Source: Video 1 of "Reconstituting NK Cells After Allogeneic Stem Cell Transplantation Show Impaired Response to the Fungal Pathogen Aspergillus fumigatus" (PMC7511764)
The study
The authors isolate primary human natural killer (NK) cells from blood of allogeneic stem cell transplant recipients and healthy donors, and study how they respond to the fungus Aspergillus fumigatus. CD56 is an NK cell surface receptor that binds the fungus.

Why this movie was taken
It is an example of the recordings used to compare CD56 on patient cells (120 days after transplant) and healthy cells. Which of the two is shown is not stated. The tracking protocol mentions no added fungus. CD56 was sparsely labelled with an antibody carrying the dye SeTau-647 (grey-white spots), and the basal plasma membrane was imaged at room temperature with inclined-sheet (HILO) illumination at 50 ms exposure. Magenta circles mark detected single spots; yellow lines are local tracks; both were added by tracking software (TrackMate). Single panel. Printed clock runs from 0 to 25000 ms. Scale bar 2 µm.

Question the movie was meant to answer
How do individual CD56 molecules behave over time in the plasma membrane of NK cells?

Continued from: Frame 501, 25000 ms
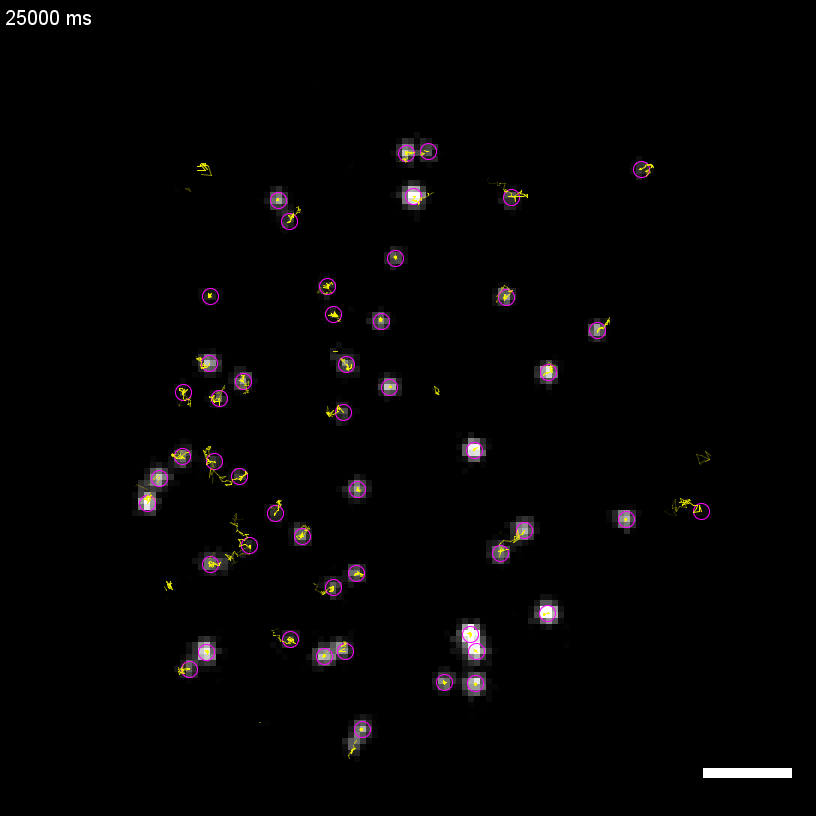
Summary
CD56 sits in the NK-cell basal membrane as a dispersed population of held and mobile molecules. At 0 ms, about 55 labelled spots cover a footprint 14 to 15 µm across. Eight molecules, including the lower group's core and one on the left side, can be followed through 25000 ms while moving only about 0.05 µm over any 5 s, barely above the tracking error. The central one shifts by nearly 0.2 µm in the first two seconds, then stays put, so not every held molecule was fixed from the start.

Most others diffuse slowly, typically near 0.02 µm²/s and slightly slower than free diffusion at longer times. A few travel farther, such as the one covering about 1.1 µm along the lower margin by 10200 ms, which then turns further outward. Some pause and move again: the bright molecule below the cell centre restarts after 4550 ms. Close pairs overlap and separate repeatedly. Brightness often changes without movement, as when a bright molecule in the lower right interior dims near 3200 ms and recovers near 5300 ms; dye fluctuation probably explains this. At the upper margin, the outermost CD56 moves inward by about 1.4 µm, mostly before 16400 ms, perhaps because that edge retracts or lifts. Local restraint by cortical actin or binding partners is plausible, though adhesion to the glass is not excluded.

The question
The movie answers the question partly. Individual CD56 molecules show mixed mobility: some stay held for 25 s, while others diffuse slowly, pause and restart. Frames at 4900, 10200, 16400 and 25000 ms show the same held positions alongside displaced neighbours. No large-scale gathering appears, and most overlaps come apart, including three between 23300 and 25000 ms, so lasting association is not shown. The movie cannot say whether the cell is from a patient or a healthy donor, compare the two, show the response to fungus, or identify what holds CD56. The authors describe a companion recording with labelled actin as showing bright CD56 moving along filaments at the cell periphery, but actin is not visible here. The diffusion value comes from one cell; faster molecules may escape the tracking, and fractions would need many cells. Overlap, blinking and multiple dyes limit the tracking of identities.

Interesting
1. A molecule right of the cell centre moves about 0.5 µm between 2100 and 4500 ms, then stays close to one place for the remaining 20 s. This could be capture by a long-lived anchor. I am fairly sure of both, since the spot is detected in every frame and has no close neighbour; the cause is a guess. Continuous tracking with actin disruption, and a glass-adhesion control such as a supported bilayer, would test it.

2. Near the lower centre, a held molecule repeatedly overlaps a mobile neighbour, or lies within about 0.5 µm of one, notably at 4900, 10200 and 25000 ms. Weak contact or a shared membrane patch could cause this. My confidence is low, because chance or exchange of partners remains possible. Two-color tracking with monovalent labels, compared with simulated random encounters, would test it.

3. Held molecules are scarce at the very edge: among those followed for about 6 s or more, 1 of 21 within roughly 1 µm of the outline was held, against 10 of 41 further in. Different cortical actin or adhesion could explain this. My confidence is low to moderate, given one cell, small numbers, a moving upper edge and uneven focus. Mobility maps from many cells with simultaneous actin imaging would test it.

